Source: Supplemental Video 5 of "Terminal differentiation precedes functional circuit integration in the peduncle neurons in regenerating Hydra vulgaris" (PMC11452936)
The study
The authors cut Hydra vulgaris polyps across the middle, discard the aboral (foot) half, and follow the foot regrowing from the oral half, recording neural activity and the presence of one neuron type, the ec5 peduncle neurons.

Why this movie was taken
It is one recording from a series made every 4 or 8 h on regenerating animals, in this animal apparently about 32 h after amputation. The printed "0h" is the authors' reference point for aligning animals, not the time of the cut. The transgenic line expresses nuclear tdTomato (magenta) driven by the Hym176C regulatory region, marking ec5 neurons, and the calcium indicator GCaMP7s (green, brighter when calcium rises) in all neurons. Light-sheet (SCAPE) volumes were acquired at about 1.3 per second; the panels show XZ (top left), YZ (top right) and XY (bottom) views. Scale bar 100 µm. Playback is stated as 1X; no running clock is printed.

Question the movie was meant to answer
At this stage, are ec5-marked neurons present in the regenerating foot, and how does calcium activity compare between individual neurons?

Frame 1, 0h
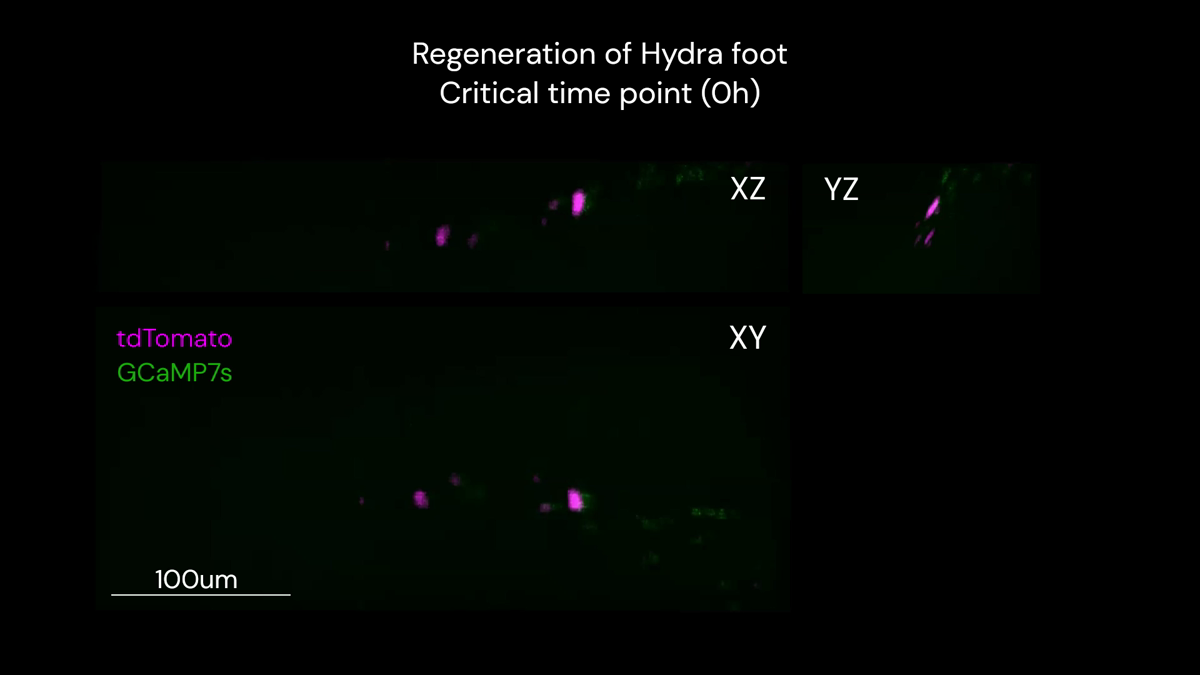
Hydra's nerve net lies between and within two epithelial layers whose cells also act as its muscle. In intact polyps, ec5 neurons populate the peduncle just above the foot. There they fire simultaneously, each shared spike usually being followed by longitudinal contraction (PMC8144215), and peduncle neurons are richly joined by innexin gap junctions (PMC3882753). Here the cut removed that region, so the regenerating stump must obtain ec5 neurons again, either from interstitial stem cells or by existing ectodermal neurons changing identity as positional cues shift. The recording asks whether such cells exist yet and whether they fire together or independently.

Some cells have already switched on the Hym176C regulatory region: about six tdTomato-marked nuclei are scattered over roughly 120 µm, one strong, one intermediate and the rest faint. That spread may mean they activated the reporter at different times, though depth in the tissue could also dim some.

Calcium is modest. GCaMP7s is weak beside the brightest nucleus and a faint neighbour, as expected for a signal filling the cell body around a nuclear marker. Unmarked cells or processes beyond them carry nearly as much signal, so part of the net may be just before or just after a spike. One frame cannot show which, or whether these neurons are synchronised.

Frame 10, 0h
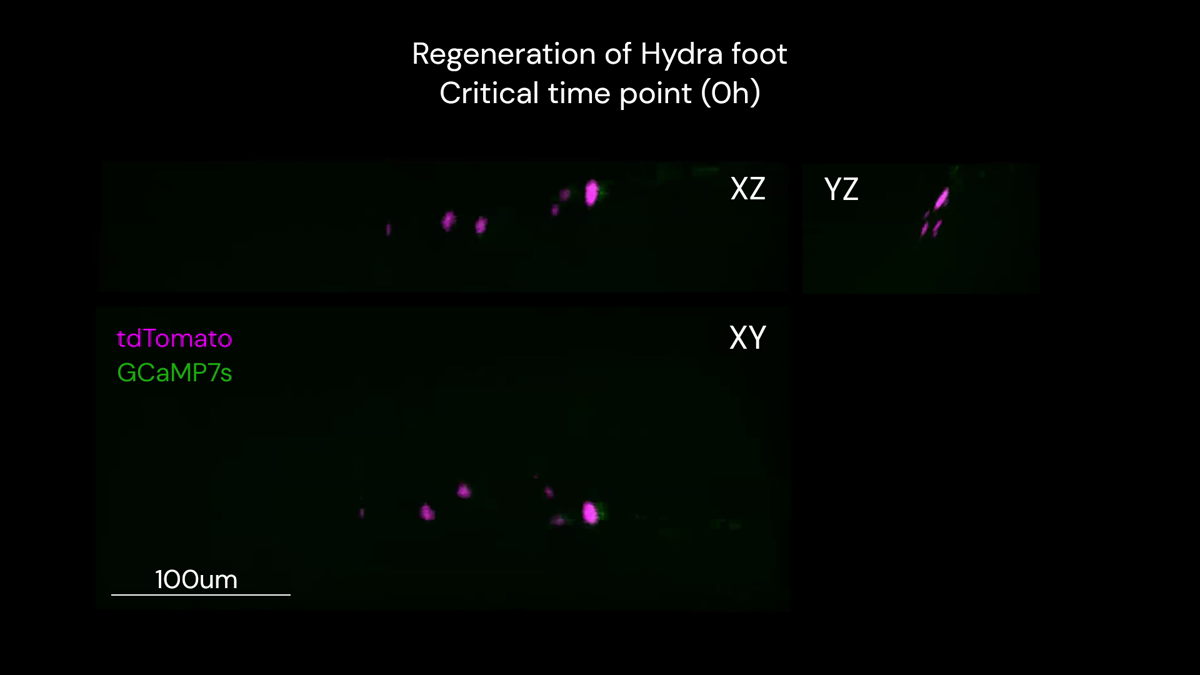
The tissue was settling after a jerk, while an earlier calcium signal faded. The marked nuclei moved together by about 6-11 µm in some 2 s, so the epithelium carried them. Most of that came in the first step of under a second, and each later step was smaller, like the tail of a muscle twitch rather than a steady drift. The row also lengthened by about 8 µm as the strongest nucleus drew away from the farthest faint one, which fits recoil of the epithelial muscle, although tilting could contribute.

Over the same steps the unmarked cells or processes beyond the strongest nucleus lost most of their GCaMP7s. The recording may therefore have opened just after a spike that caused the twitch, but neither onset was seen. Some of those structures lie near the volume edge, so lost sampling may add to the fall.

One faint nucleus became almost as bright as its intermediate neighbour. Synthesis and maturation of tdTomato would take far longer than this brief recording, so the cell probably moved into a better-sampled position. This weakens the earlier suggestion that brightness ranks cells by when they activated the reporter.

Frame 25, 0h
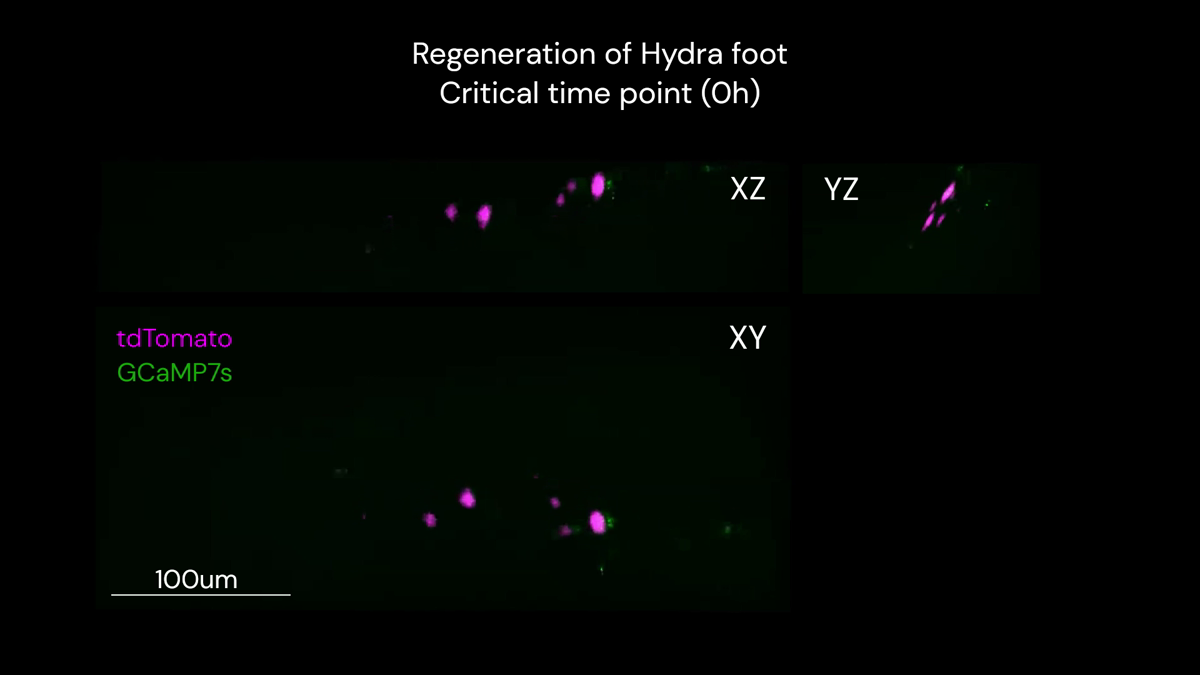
A local calcium spike was followed at once by a small twitch. GCaMP7s beside the strongest ec5 nucleus roughly doubled within one volume, under a second, then slowly declined. Signal rose in the same step or the next one on that cell's other side, beside a faint marked neighbour, and in unmarked cells or processes beyond it. The two well-marked nuclei farther along the row showed no clear rise.

As the signal peaked, every tracked nucleus jumped about 2-3 µm in one volume and then almost stopped. That order fits neural firing driving the epithelial muscle, as ec5 spikes do in intact polyps (PMC8144215), although one pairing could be coincidence. The twitch was small and shortened nothing visibly.

The response is a first hint that neighbouring ec5 neurons do not fire equally, perhaps because their coupling is incomplete. It is not proof: GCaMP7s levels may differ between cells, and in intact polyps ec5 neurons firing together also differ in response size (PMC8144215). Tissue motion probably also changed sampling, since one middle nucleus brightened while the farthest faint one nearly vanished.

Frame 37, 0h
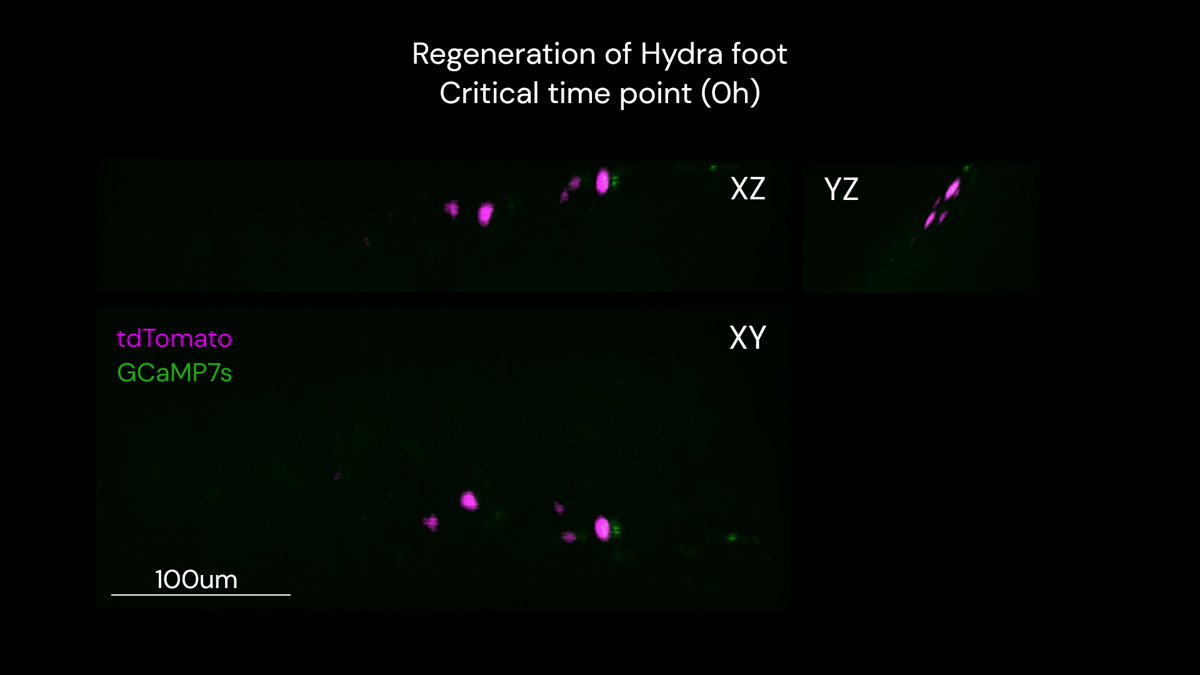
A second calcium spike and twitch followed the first by 3-4 s. GCaMP7s beside the strongest ec5 nucleus had been declining, then rose abruptly again together with the unmarked cells or processes beyond it. It weakened slightly while the adjacent tdTomato stayed bright, so loss of that cell from the volume does not explain the change. One volume after the rise, the nuclei moved about 1.5-2.6 µm in a single step and then paused. The repeat makes a neural trigger for these twitches likelier, and a spacing of a few seconds is within the range seen between ec5 spikes in intact polyps (PMC8144215).

The faint signal roughly 17-20 µm from the second-brightest nucleus, on the side toward the strongest, also became clearer. It had been dimly visible from the start, and the whole dim background is redrawn at the last frame, so its rise cannot be timed. It is too far to assign to that small cell body, so it is probably a neurite or an unmarked neuron. No clear rise is seen at the second-brightest nucleus itself, which keeps activity uneven but does not exclude weak shared input.

A faint tdTomato nucleus appeared about 24 µm from the nearly lost farthest one. It was probably an existing ec5 neuron carried into better view.

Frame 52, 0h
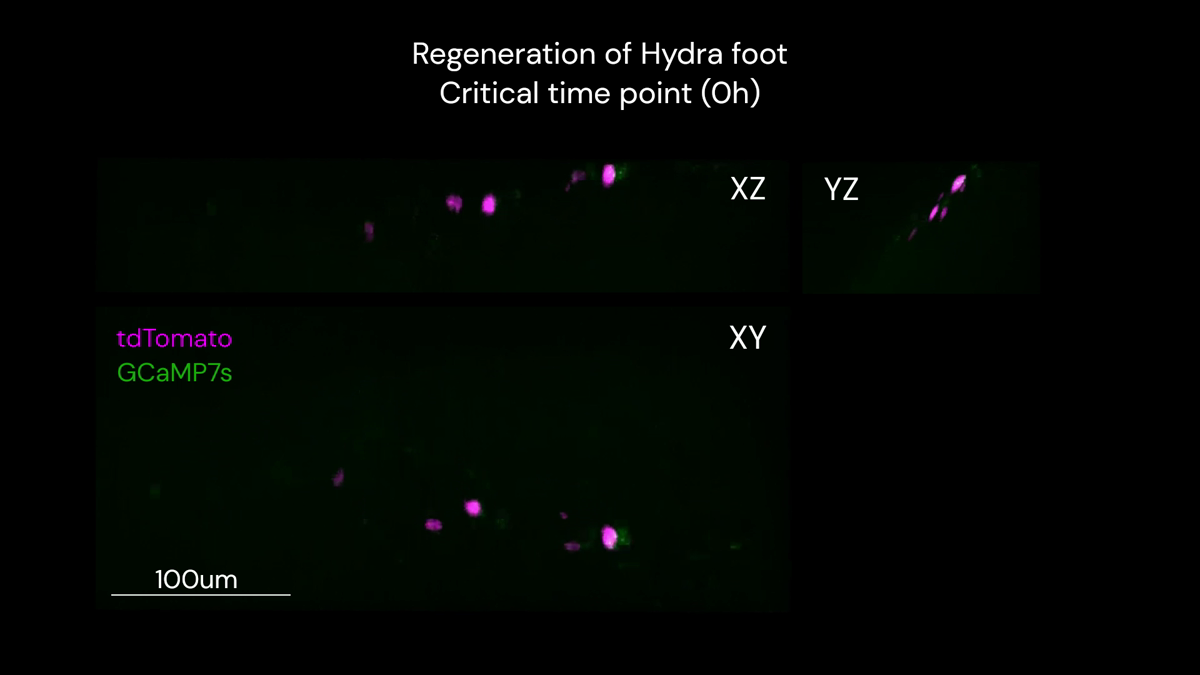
The strongest ec5 neuron spiked again, and the tissue twitched with it. GCaMP7s beside its nucleus fell by nearly half, rose back to its earlier peak within one volume, and then fell to its lowest level so far. All tracked nuclei moved about 1-2 µm as it rose, paused, and moved again with a smaller calcium rise 2-3 s later. Calcium spikes and small tissue steps are therefore recurring together. No matching spike appears at the second-brightest nucleus, and the faint signal about 17 µm from it held its level, so it is probably a neurite or unmarked neuron with different activity.

The strongest nucleus moved about 6 µm laterally and the far end barely 1 µm, lengthening the row by about 3 µm. The far-end nucleus that became clearer is the one that had just appeared, not the original farthest cell, which stayed faint some 24 µm away; both changes are too fast for reporter synthesis and reflect sampling. The unmarked signal beyond the strongest cell faded near the volume edge, so its loss need not mean falling calcium. A faint unmarked spot about 100 µm beyond the far-end nucleus became visible, perhaps through activity.

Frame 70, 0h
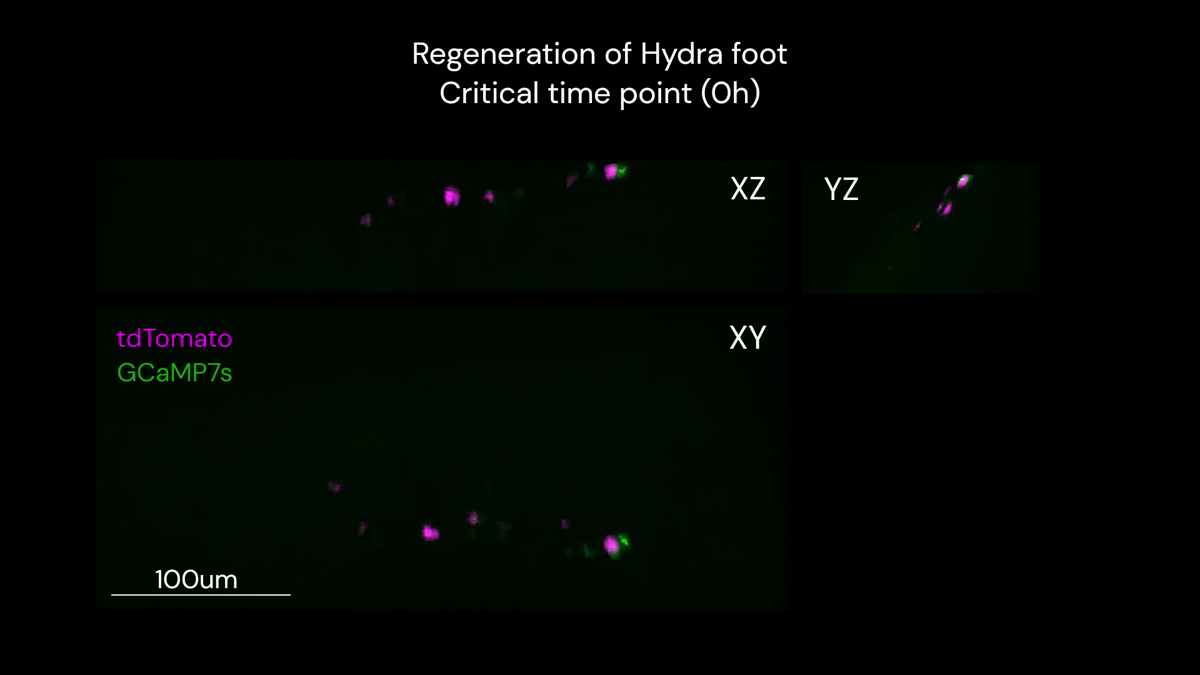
Calcium beside the strongest ec5 neuron climbed in steps rather than creeping up, and each main step came with a twitch. GCaMP7s there rose abruptly about midway, held, then rose again at the end to slightly above its earlier peaks, while its tdTomato shrank slightly. The nuclei moved about 2 µm with the first rise and about 1 µm with the second. Spikes are now following one another every 2-4 s before calcium has fully recovered, so they build on each other.

A second spot brightened early on the cell's other side, next to a faint marked nucleus whose tdTomato was fading. It may be that neuron's cytoplasm or a neurite, exposed by tissue motion as much as by rising calcium. The marked neighbours farther along the row showed no clear rise.

The second-brightest nucleus dimmed while its neighbour brightened, reinforcing sampling rather than expression as the cause. The original farthest faint nucleus came back into view between that neighbour and the newer far-end nucleus. With all of them counted, about seven ec5 nuclei have been seen.

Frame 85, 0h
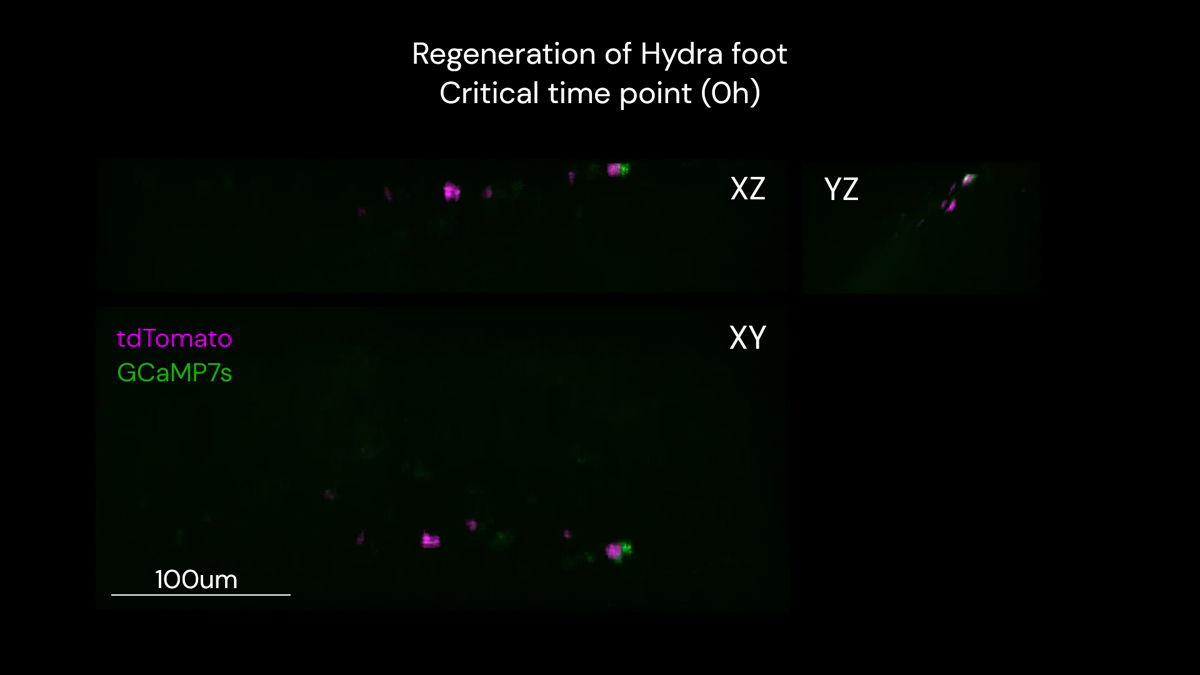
Calcium stayed high around the strongest ec5 neuron, and more of the surrounding net could be seen. Faint GCaMP7s patches became visible over more than 200 µm, including beside the row and at the unmarked spot 80-100 µm beyond the far-end nucleus. They and the diffuse haze surfaced in a single step when the video encoding refreshed its dim background, which happens at fixed intervals. These unmarked neurons or neurites are probably more active than at the previous refresh, but when they rose, whether they rose together and how slowly they fell cannot be read.

The signal beside the strongest nucleus, bright enough to follow, behaved differently: it started high, sagged by about a quarter and recovered at the end. The spot on its other side brightened, then faded. The second-brightest nucleus stayed without clear GCaMP7s, so it may respond weakly or carry little indicator.

The nuclei moved in two brief jumps of about 1.5 and 2 µm, the first as the background was redrawn and the second with the final recovery beside the strongest nucleus. These resemble the earlier twitches, and no large contraction followed.

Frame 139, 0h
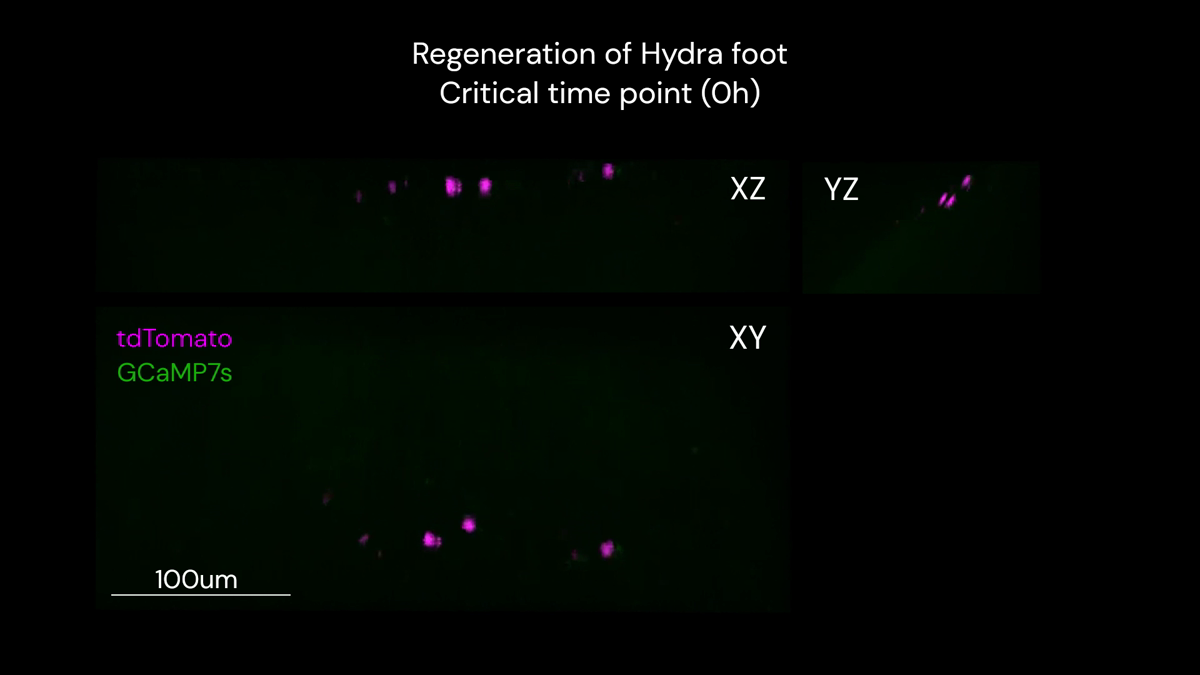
The net fired one clear shared volley and then fell silent. After a plateau, GCaMP7s beside the strongest ec5 neuron sagged, then almost doubled within one volume to its highest level yet. In that same step signal appeared in unmarked cells or neurites on both sides of the row, including the spot about 106 µm beyond the far-end nucleus, and rose in the patch about 20 µm from the second-brightest nucleus. Onset within a second over more than 200 µm points to common drive. All then faded over about 6-8 s. The strongest nucleus kept clear tdTomato, so its calcium probably fell.

The tissue twitched in the very same volume: every tracked nucleus jumped about 2.5-3 µm, with the row shortening slightly. Before and after, it was almost still. This is an abrupt, muscle-like response to a neural volley, though far smaller than a full body contraction.

The two well-marked middle nuclei showed no clear GCaMP7s of their own, even as one gained tdTomato through better sampling. Poor positioning is therefore a less likely reason; weak response, low indicator expression or incomplete coupling remain possible. Another tiny marked nucleus may have entered beside the far group.

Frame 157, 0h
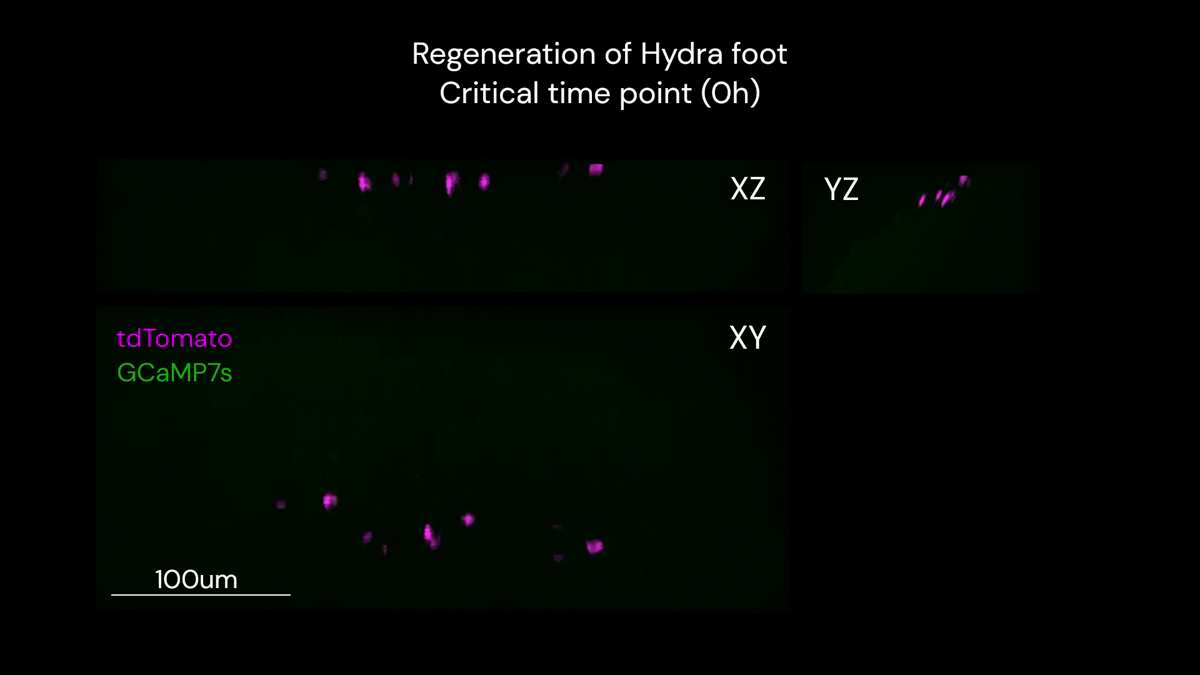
The net stayed at rest after the last volley, with no clear GCaMP7s transient in marked or unmarked cells. The faint signal beside the strongest ec5 neuron disappeared, but that nucleus now sits at the volume edge, so lost sampling may add to falling calcium.

More ec5 neurons are present than earlier counts suggested. A barely visible tdTomato nucleus at the far end gradually became one of the brightest, and late on another faint one appeared about 27 µm beyond it. A further faint nucleus appeared near the strongest cell, bringing the count to about nine. Reporter synthesis is too slow for this, so moving tissue probably exposed existing cells. The second-brightest cell group now shows a two-lobed nuclear signal, possibly two adjacent nuclei. The brightened nucleus has no matching calcium rise, consistent with quiescence.

The strongest nucleus moved another 7 µm toward the nearly stationary middle pair. This gradual change without a volley fits tilting or slow muscle tone better than a contraction burst.

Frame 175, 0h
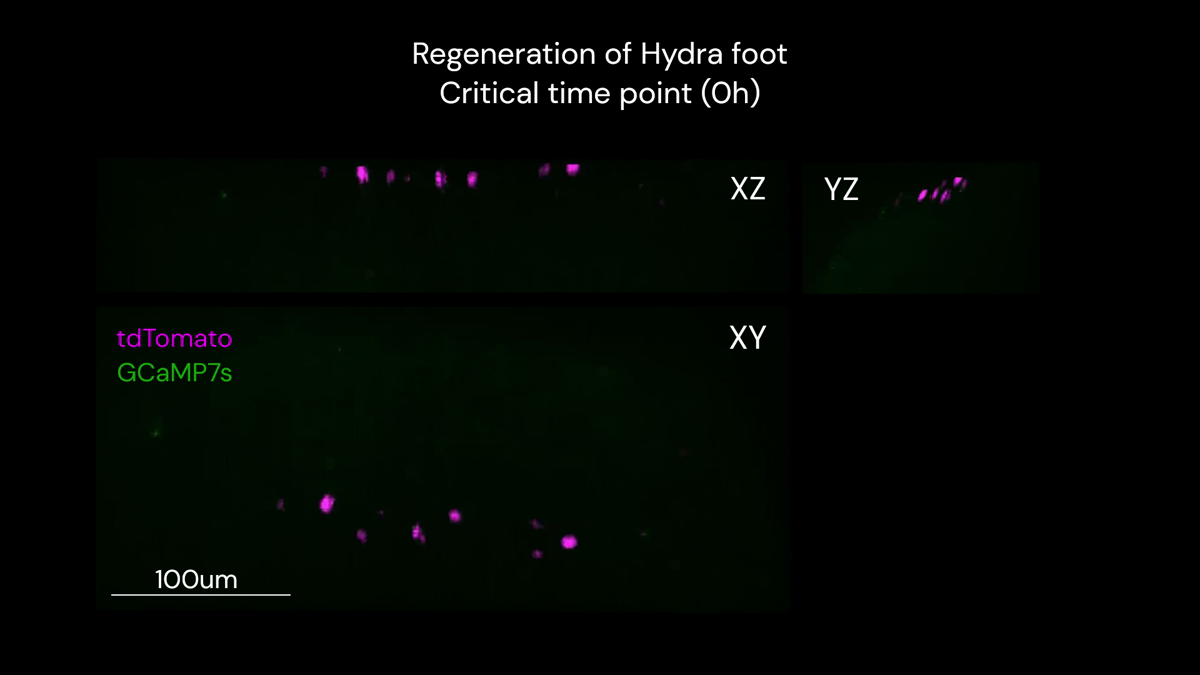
The tissue carrying the ec5 neurons is shortening smoothly during neural silence. The strongest nucleus moved about 14 µm in under 5 s toward the farthest bright one, the middle pair moved about 7 µm and the farthest barely 1 µm, so the row lost roughly 9% of its length along its whole span. Its depth spread did not grow, so tilting now looks less likely, although the strongest nucleus still touches the volume edge. The motion has no jumps and carries the nuclei back along the row, undoing the displacement built up while the net was spiking. Recovery from those twitches or slow epithelial tone could produce it without a neural volley.

Calcium stayed low in ec5 neurons. The strongest nucleus regained full tdTomato, yet GCaMP7s did not return beside it, so its earlier loss probably reflects falling calcium more than lost sampling.

A few unmarked neurons or neurites gave faint signals at different times: first a patch about 20 µm from the farthest bright nucleus, later a spot about 100 µm beyond it. That spot lies some 40 µm from the one active in the earlier volley, so it is probably another neuron. This resembles isolated activity or changing sampling, not a shared volley.

